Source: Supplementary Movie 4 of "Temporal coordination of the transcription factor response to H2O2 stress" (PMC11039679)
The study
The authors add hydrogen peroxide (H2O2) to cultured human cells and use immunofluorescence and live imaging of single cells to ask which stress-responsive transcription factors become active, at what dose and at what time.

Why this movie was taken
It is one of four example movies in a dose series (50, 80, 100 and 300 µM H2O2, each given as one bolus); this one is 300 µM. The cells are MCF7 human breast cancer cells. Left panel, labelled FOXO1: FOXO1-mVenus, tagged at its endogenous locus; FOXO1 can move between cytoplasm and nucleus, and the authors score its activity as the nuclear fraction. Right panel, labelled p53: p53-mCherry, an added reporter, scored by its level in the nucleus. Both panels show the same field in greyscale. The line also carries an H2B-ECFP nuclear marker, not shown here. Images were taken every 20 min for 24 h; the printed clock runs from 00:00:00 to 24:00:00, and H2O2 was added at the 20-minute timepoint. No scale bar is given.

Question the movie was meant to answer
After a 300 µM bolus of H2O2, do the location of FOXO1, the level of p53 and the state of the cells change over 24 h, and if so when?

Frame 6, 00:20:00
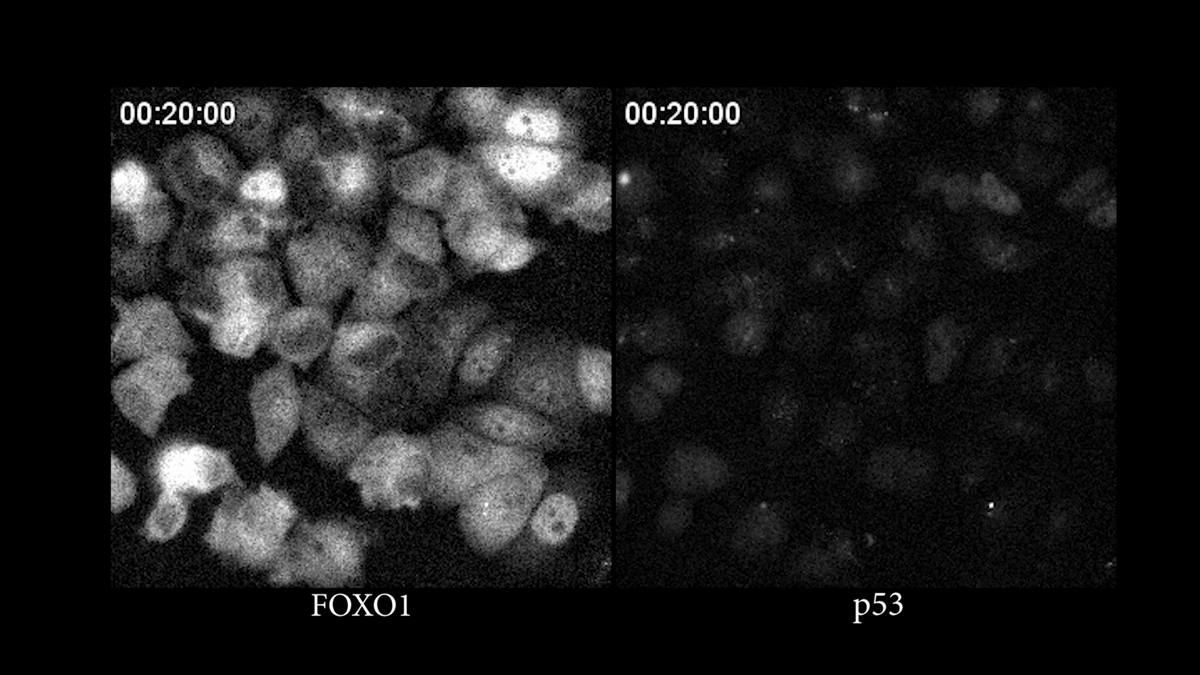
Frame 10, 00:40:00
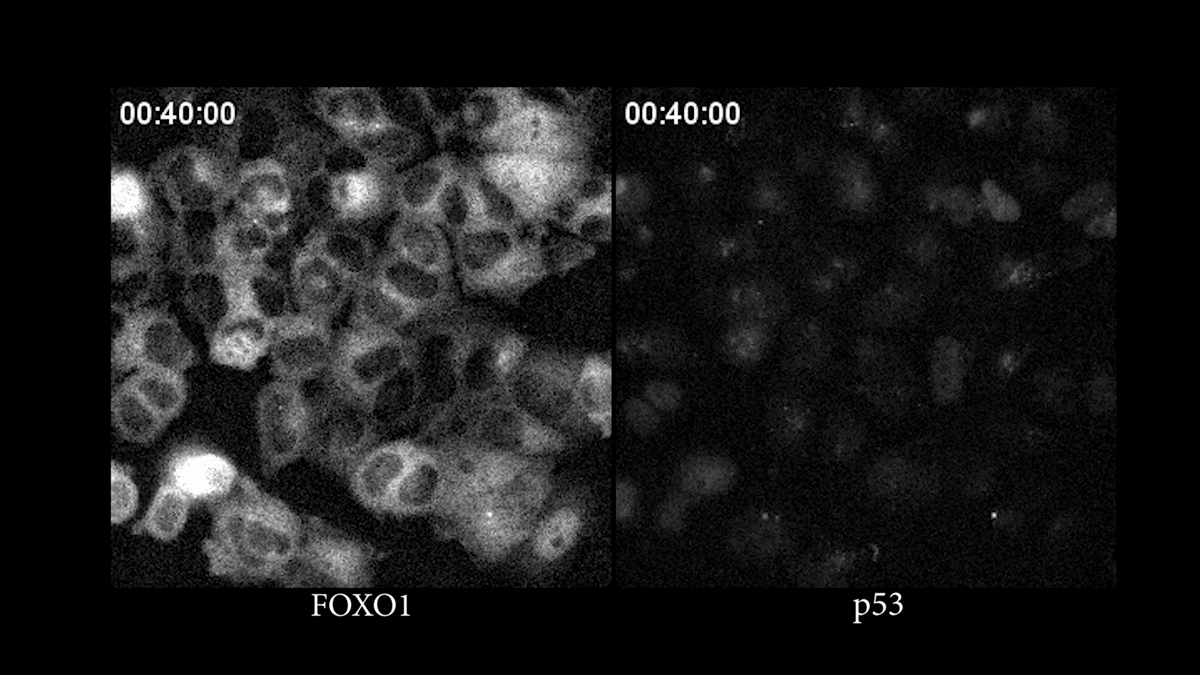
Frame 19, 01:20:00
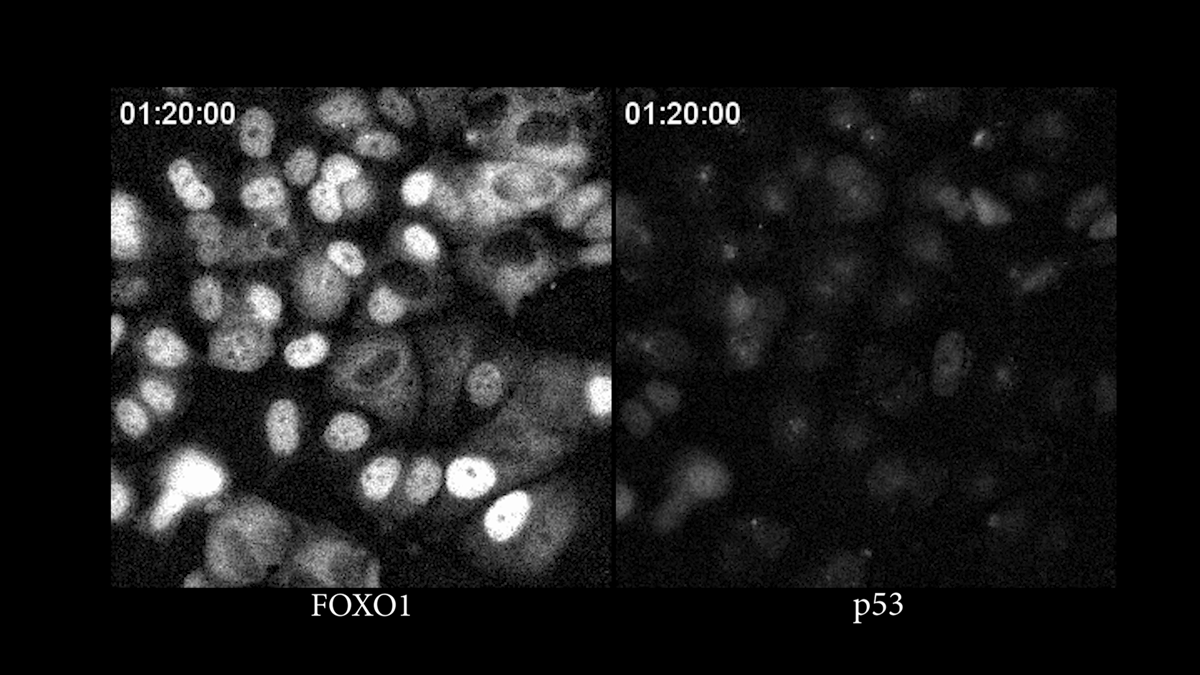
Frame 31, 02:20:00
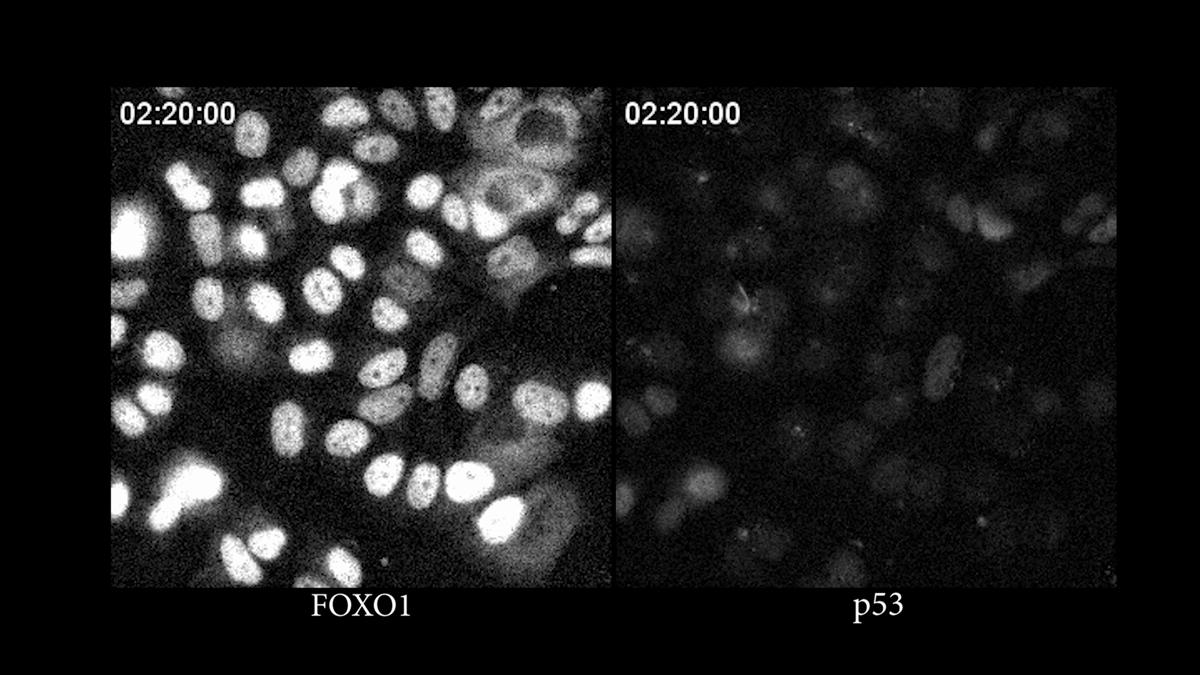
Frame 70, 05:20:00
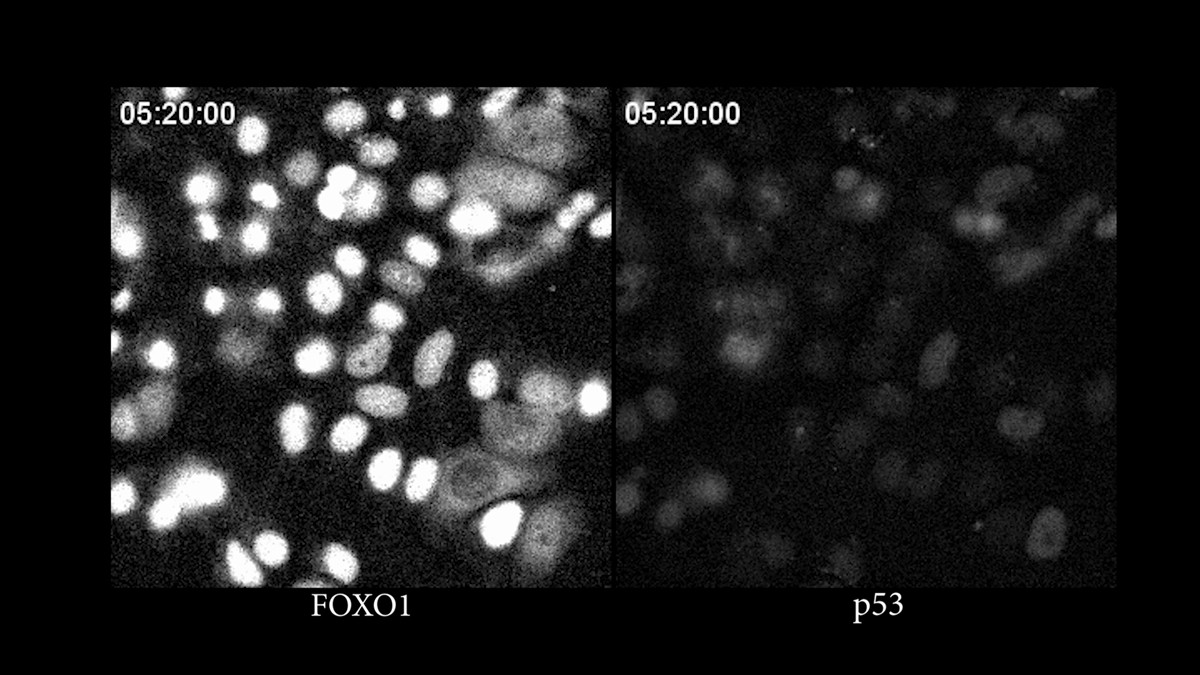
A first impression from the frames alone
FOXO1 location before death appears to set whether the dead cell keeps FOXO1. Seen: cells whose nuclei collapse with FOXO1 inside keep compact, bright FOXO1 bodies for many hours, mostly to the end. Cells that fail after FOXO1 has become excluded or even (left-edge pair by 09:40, angular upper-right cell about 14:00, uppermost cell at 15:40, lower-right cells at 18:00, 19:00 and 22:00) lose most of it within one or two time points. Inference: there are two death forms. In one, protein is trapped or oxidatively fixed on condensed chromatin; in the other, soluble protein escapes through a ruptured membrane. Known: soluble proteins escape when a plasma membrane ruptures, so long retention needs binding, crosslinking or an intact barrier. A dead cell would then score as permanently FOXO1-active.

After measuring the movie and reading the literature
Some peroxide-killed cells keep FOXO1, others dim
After a lethal peroxide dose, 12 of 15 measured cells with the protein FOXO1 held in the nucleus stayed bright when the nucleus shrank, while all 8 measured deaths with FOXO1 outside or spread evenly dimmed more, but whether FOXO1's position or the way the cell dies decides this is untested.

The deciding tests (membrane dye, caspase reporter, FRAP, free nuclear mVenus) could not be run on this movie, so cause is untested.

After 300 µM peroxide most cells in the field move FOXO1 into the nucleus, and later many nuclei shrink abruptly. The reader noticed that these stay bright, while cells with exported or even FOXO1 go dim when they fail. The contrast is there. By fixed disc, 12 of 15 locked cells kept at least 0.75 of local FOXO1 light, and 0 of 8 non-locked deaths did (range 0.28-0.74). Three locked cells dropped to 0.50-0.70, though blurred. The cells were picked by eye in one field. Kept bodies are clipped on the display, and the one unsaturated nucleus lost about half its fitted FOXO1. Only 2 of 8 non-locked deaths fell below half by disc, so 'lose most' is too strong.

In three non-locked cells tested for defocus, no matching FOXO1 light appears around the loss and red light holds or rises. In three others (A, B, D1) red edges softened, so defocus remains possible there.

Does location set the outcome? Evidence leans towards the form of death, at about 50%. Nuclear p53 signal fell with FOXO1 in 4 of 7 events, but not in the other 3, and in 3 of those 4 defocus could contribute. One traced cell at 100 µM with non-nuclear FOXO1 compacted and stayed bright for 13 hours; that is one cell at a milder dose. Three cells that had been locked, then re-exported, dimmed later. Two locked nuclei and one non-locked neighbour failed within about 40 minutes with opposite outcomes, so time alone is not the cause. This last result fits location as well as death form. Binding or oxidative fixing keeps about 30%.

The paper marks death (97% at 300 µM) and greys those cells out of its traces; Supplementary Fig. 2 compares dying with surviving cells. This largely removes the feared scoring error for cells recognised as dead. I found no mention of retention or leakage in what I read.

Abrupt loss of a soluble probe is already an assay for necrosis. Most nuclear proteins stay mobile in condensed apoptotic chromatin, HMGB1 and CAD excepted, and condensation can coincide with membrane rupture. What is left as new is narrow: FOXO1 shows such a kept/lost split, associated with its location, in one movie. FRAP on collapsed bodies with a membrane-impermeant dye would decide whether it is bound.

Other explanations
(1) FOXO1 location sets retention by binding or oxidative crosslinking, about 30%: FOR the 300 µM split and opposite outcomes in neighbours dying within about 40 min (l and m vs (510,430)); AGAINST the half-loss in m, three locked exceptions, the 100 µM cell and p53 falling in 4 of 7. Needs FRAP. (2) Fast losses are defocus or detachment, about 12% for the class. AGAINST, in the 3 cells tested (top cell, two lower-right): no matching FOXO1 gain around the loss (centre -197k, -208k, -246k; annuli -141k to +18k), red level held or rose. FOR: red gradients fell in A, B and D1, slightly in D2 (6.0 to 5.4), and these A, B, D1 cells had no annulus test; the top cell's outer annuli also fell. (3) Saturation hides loss from kept bodies, about 8% as the whole story: fits give post/pre 0.51-1.14 and late/post from 0.68 to 1.8, too unstable to prove constancy. (4) Bleaching: rejected, since neighbours change at different times. The red rise at death may be autofluorescence (inference).

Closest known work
Nearest: PMC5253725 (opened by passages). Same: live single cells abruptly lose a soluble probe in necrosis while an insoluble marker stays; apoptotic cells keep the probe until secondary necrosis. Differs: engineered caspase probe, other drugs. Left as new: only that a peroxide-activated transcription factor, FOXO1, shows the kept/lost split in association with its location in one movie. PMC2713420 (opened): HMGB1 and CAD become immobile on apoptotic chromatin, but GFP and most nuclear proteins stay mobile in condensed chromatin; dying cells in trauma release HMGB1. Same theme, FRAP-tested; FOXO1 not tested. PMC6294780 (opened): nuclear rounding and condensation coincide with plasma-membrane rupture in pyroptosis, so collapse does not prove an intact membrane. PMC11039679 (source, opened). PMC10187433 (preprint) and PMC4993923 (H2O2 death modes): not opened, titles and abstracts only.

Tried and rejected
Automatic drop detection over four movies was useless: migration gave 83-96 hits in the other movies and 33 here, so no unbiased death census exists. Tracking failed in crowded cells; u, v, q, w, k were left out of fits, and discs used 12 of the seeds. Fits to clipped bodies were unstable: amplitude up to 1851, one post/pre above 1 (p, 1.14), late/post up to 1.8. Time of death as sole cause was rejected: one non-locked cell dimmed by 2:00, while locked nuclei collapsed at 10 and 15 h and stayed bright. A p53 disappearance at 100 µM (17:20) was in a living cell. An earlier draft leaned on nuclear p53 leakage; recounted, it holds in 4 of 7 events with defocus unexcluded, so confidence was lowered.

